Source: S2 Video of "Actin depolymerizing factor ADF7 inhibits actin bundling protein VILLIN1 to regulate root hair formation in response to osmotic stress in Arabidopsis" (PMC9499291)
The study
The authors use Arabidopsis thaliana mutants and overexpression lines of ADF7 (an actin-depolymerizing factor) and VLN1 (an actin-bundling protein) to ask how they affect root hairs and the actin cytoskeleton, under normal and osmotic stress conditions.

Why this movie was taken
It belongs to a set following single actin filaments in living root epidermal cells of different genotypes. This one is from adf7-2, a T-DNA knock-out of ADF7; a matching Col-0 (wild-type) movie exists. Actin filaments are labelled with fABD2-GFP (green); dimmer filamentous structures are taken as single filaments, brighter ones as bundles. Laser scanning confocal, 100x oil objective, elongation zone of the root tip, seedlings about 4 days old. Single panel. Images were collected every 3 s; the printed clock runs from 129 s to 153 s. The red and blue dots are not explained; they probably mark the followed filament. The scale bar is unlabelled in the movie; it is 10 µm in the related figure.

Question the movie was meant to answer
How does the length of an individual actin filament change over time in a root cell lacking ADF7?

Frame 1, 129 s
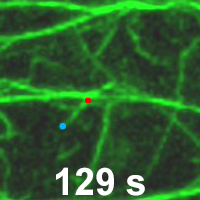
This epidermal cell of the root elongation zone has a cortical actin array just under its plasma membrane. Thick bundles, which in plant cells generally serve as tracks for myosin-driven transport, run through the region, and thinner filaments cross the spaces between them. In other work, plant filaments grow fast by adding profilin-bound actin at their barbed ends. They are then cut down mainly by severing, as ADF binds older, ADP-loaded subunits and twists the filament until it breaks. Villins such as VLN1 cross-link filaments into bundles and can shield them from this attack. The cell here lacks ADF7, though other ADFs probably remain, so the movie asks how one filament gains or loses length when part of the severing and depolymerizing machinery is missing.

At 129 s the array holds both populations: intensely fABD2-GFP-labelled bundles, some converging, and faint strands that are candidates for single filaments. The followed filament is short and dim, running from beside the central bundle, at one dot, to an apparently free tip near the other. It may have been nucleated on the bundle's side or peeled away from it; one frame cannot tell. Nor does fABD2, which coats filament sides, reveal which end is barbed, or whether the filament is growing or shrinking.

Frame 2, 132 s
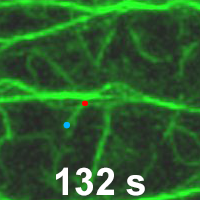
The followed filament swings and bends within 3 s but shows no clear loss of length. Its upper part still meets the central bundle, while its outer part now points more steeply away. The dots are about a fifth closer (roughly 1.3 µm if the bar is 10 µm), yet faint fABD2-GFP signal continues past the outer dot, so dot spacing alone would overstate shortening. Streaming cytoplasm or myosin-driven movement of neighbouring actin probably pushes this flexible filament about; balanced growth and loss at its ends remains possible.

Around it, the fine array remodels much faster than the thick bundles, which persist with modest shape changes, including a strand bowing out from the central bundle. A short fragment below the followed filament is no longer recognisable and new faint strands appear. In the upper space, a filament that had reached down to the central bundle loses its lower half, and the strand running up from the bundle's far side loses the stretch nearest the bundle. A long thin strand beyond the sturdy branch now shows a gap between two pieces. These losses could be severing by remaining ADFs or other factors, but segments leaving the focal plane would look the same.

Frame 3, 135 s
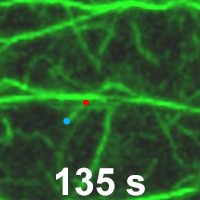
The followed filament swings back toward a shallower angle to the central bundle and may have lost a little of its outer end. The dots are only slightly closer, too small a change to count as shortening by itself. However, the fABD2-GFP signal that ran past the outer dot at 132 s no longer continues directly from it. A faint strand lies below, so a distal piece may have been severed by remaining ADFs or other factors. It could equally be a separate filament, or the tip may have bent out of focus. No fragment is seen separating, and there is no rapid collapse.

Elsewhere, single filaments keep turning over or moving within 3 s: the strand near the far right of the upper space disappears, and a curved filament beside it loses its hooked end. Thick bundles and the sturdy strand branching below the central bundle persist, consistent with cross-linking, probably by villins, protecting them. Filament remodelling therefore continues without ADF7; whether it is slowed needs the wild-type comparison.

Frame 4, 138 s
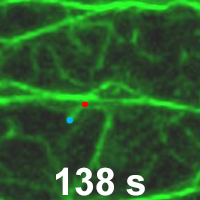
The followed filament now looks shorter, mostly from its free end. The dots are about a fifth closer than at 135 s: the outer one has drawn back toward the central bundle, while the inner one has moved out only slightly. Subunit loss at the tip or removal of a short end piece by remaining ADFs would both fit, as would tilting out of focus. The faint strand below now runs beside the filament rather than in line with its tip, which makes a separate neighbour more likely than a severed piece.

Clearer evidence of severing comes from the curved filament in the upper space: a gap opens mid-length and a piece persists on each side. Even so, its middle could have left the focal plane. The filament hanging from the upper bundle loses its lower part, whereas a knotted strand nearer the central bundle appears as a longer, straighter filament, probably pulled straight or extended. Breakage therefore probably continues without ADF7, while the thick bundles persist.

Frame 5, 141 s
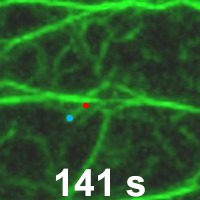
The followed filament has nearly held its length over these 3 s. It swings back to a shallower angle to the central bundle while the dots close by only about 6%, too little to count as further shortening by itself. The loss seen by 138 s has therefore slowed, which suggests a brief trimming or a tilt out of focus. Its fABD2-GFP signal is fainter, probably from a shift in focal plane, and a faint neighbour running nearly parallel makes its edges harder to judge.

In the upper space, the two pieces of the curved filament stay apart: the one nearer the upper bundle probably swings to a new angle by itself, while the other fades. Independent movement supports real severing at 138 s without ADF7. The strand bowing out from the central bundle also changes. Its arch opens at the crest, leaving two straighter arms that point away from the bundle on either side. Breakage where the strand was most bent would fit, since bending strain promotes severing in purified actin, but the crest may simply have left focus. The sturdy strand below bends along its length without breaking, so cytoplasmic or myosin-driven forces probably still act on cross-linked actin.

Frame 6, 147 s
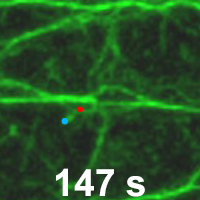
The followed filament is carried outward with almost no change in marked length. Over these 6 s, both dots move away from the central bundle by about 1 µm, roughly along the filament's axis, and their spacing falls only about 7%, so faster shortening has not resumed after 141 s. Sliding by myosin or streaming cytoplasm is the simplest explanation; matched loss at one end and growth at the other is possible, but fABD2 cannot show subunit flow. A faint strand still runs from the inner dot toward the bundle. If it belongs to the filament, detachment is not shown, and the advancing tip may have grown by up to about 1 µm instead. With a near-parallel neighbour at 141 s and a doubled interval, the filament's identity is also a little less certain.

The bowed strand is continuous across its crest again, so the break suggested at 141 s now looks more like a focus change, though end-to-end re-joining remains possible. In the upper space, the curved filament pieces give way to a forked strand hanging from the upper bundle. The fine array thus keeps remodelling without ADF7, while the thick bundles largely persist.

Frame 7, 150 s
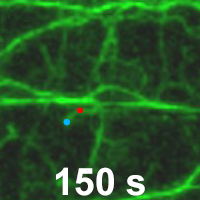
The followed filament loses a little more marked length at its free tip: the outer dot draws back while the inner one hardly moves, leaving them about 8% closer. That is about the same loss as over the previous 6 s, but still a slow nibble, not a collapse. The compact fABD2-GFP-rich spot beside the tip at 147 s is gone and no fragment is seen, so subunit loss, removal of a very short piece or a tip tilting out of focus all remain possible.

The filament now reads as one curved strand continuing past the inner dot to the junction of the central bundle and sturdy branch. The inner dot therefore probably marks a bend or chosen reference point, not a second end. This weakens the idea of loss at that end by 147 s, and leaves sliding, swinging or growth at the tip to explain the outward shift.

In the upper space, several fine strands become visible together, and one now reaches down from the upper bundle toward a small arch, about 7 µm further than at 147 s. Growth is possible, since the roughly 2 µm/s needed is within the range reported for formin-driven filaments in hypocotyl cells (PMC13280191), but the simultaneous appearance of several strands suggests that many came into focus. The thick bundles persist.

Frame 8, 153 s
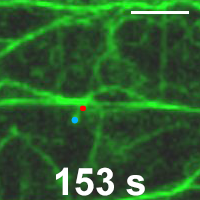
The followed filament shortens more over these 3 s than in any step since 138 s. It swings steeper against the central bundle and its free tip draws back, leaving the dots about a fifth closer, or roughly 0.6 µm if the bar is 10 µm. No released piece is seen. The rate, about 0.2 µm/s, is close to that reported for pointed-end shrinkage in Arabidopsis hypocotyl cells (PMC13280191), so simple end loss would suffice; removal of a short piece or tilt out of focus also fits. The inner reference point also moves toward the bundle, and the curved continuation seen at 150 s is now hard to trace, so part of the filament may have zippered onto the bundle rather than disassembled. Dot spacing has roughly halved since 135 s, in uneven steps.

In the upper space, the hanging fork's junction moves down by about 2 µm as its arms appear to merge and its stem becomes stronger, consistent with bundling. A strand about 12 µm long appears beyond the sturdy branch, probably by entering focus, since growth would require about 4 µm/s, faster than the 2 to 2.25 µm/s reported for formin-driven filaments. Shortening thus continues without ADF7; whether it is slower needs comparison with wild-type filaments.

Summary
Beneath the plasma membrane of this elongation-zone cell, actin forms durable bundles and fast-changing fine filaments. In other work, profilin-bound actin feeds filament growth, ADF-family proteins sever and depolymerize filaments, and villins cross-link filaments and can protect them. This cell lacks ADF7, but other ADFs probably remain.

The followed filament runs from beside the central bundle to an apparently free tip. Its marked length falls from about 6.2 µm at 129 s to 4.6 µm at 135 s and 3.5 µm at 141 s, taking the bar as 10 µm. It then nearly holds its length while moving outward (3.3 µm at 147 s), before reaching 2.4 µm at 153 s. The filament swings throughout, probably pushed by streaming or myosin, and no released fragment is seen.

Around it, fine strands appear, vanish and merge within seconds, though focus changes explain some of this. A curved filament in the upper space opens a gap at 138 s and its pieces stay apart at 141 s, the clearest sign of severing. The central and upper bundles persist with modest changes of shape. Turnover therefore continues without ADF7, at least in part of the array.

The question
The filament shortens unevenly. Its marked length drops about 60% in 24 s, a mean of about 0.16 µm/s, with near-stability from 141 to 147 s and renewed loss by 153 s. No sustained growth is seen, although the tip's outward shift by 147 s could include a little.

The movie answers partly. The frames at 129, 135, 141, 147 and 153 s show the overall trend. The rate is less secure: the largest single drop, about 1.3 µm by 132 s, came while fABD2-GFP signal continued past the outer dot, the inner dot may not mark a true end, and tilting out of focus or zippering onto the bundle would mimic loss. Severing of this filament is not shown. In the matching Col-0 movie, one filament's marked length falls from about 5.2 to 2.0 µm in 9 s, about 0.36 µm/s, and it is no longer marked 3 s later. Shortening here is thus about half as fast, which fits slower loss without ADF7, but one chosen filament per genotype cannot establish it. The rate here is also close to the roughly 0.2 µm/s reported for pointed-end shrinkage in Arabidopsis hypocotyl cells (PMC13280191), so slowing cannot be judged from the rate alone.

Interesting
1. A strand arches off the central bundle (135 s), seems broken at its crest (141 s), then is continuous again (147 and 153 s). Slack actin may buckle under motor force, or the strand may break and re-join. A focus change is likeliest; confidence in repair is low. Test: fast z-stacks, with and without myosin inhibition.

2. The fork hanging from the upper bundle gains a longer, stronger stem between 150 and 153 s, its junction descending about 2 µm. This suggests zippering into a bundle; confidence is moderate, since overlap could mimic it, and the junction did not descend between 147 and 150 s. Test: measure zippering rates in wild type, *adf7*, *vln1* and the double mutant, with labelled VLN1.

3. A bright bend at the cell region beyond the filament's free tip stays near one place from 129 to 153 s while its attached strands change. It could be a membrane anchor, a cross-link or an organelle contact. Its persistence is fairly clear, its identity a guess. Test: co-image membrane, ER and formin markers.

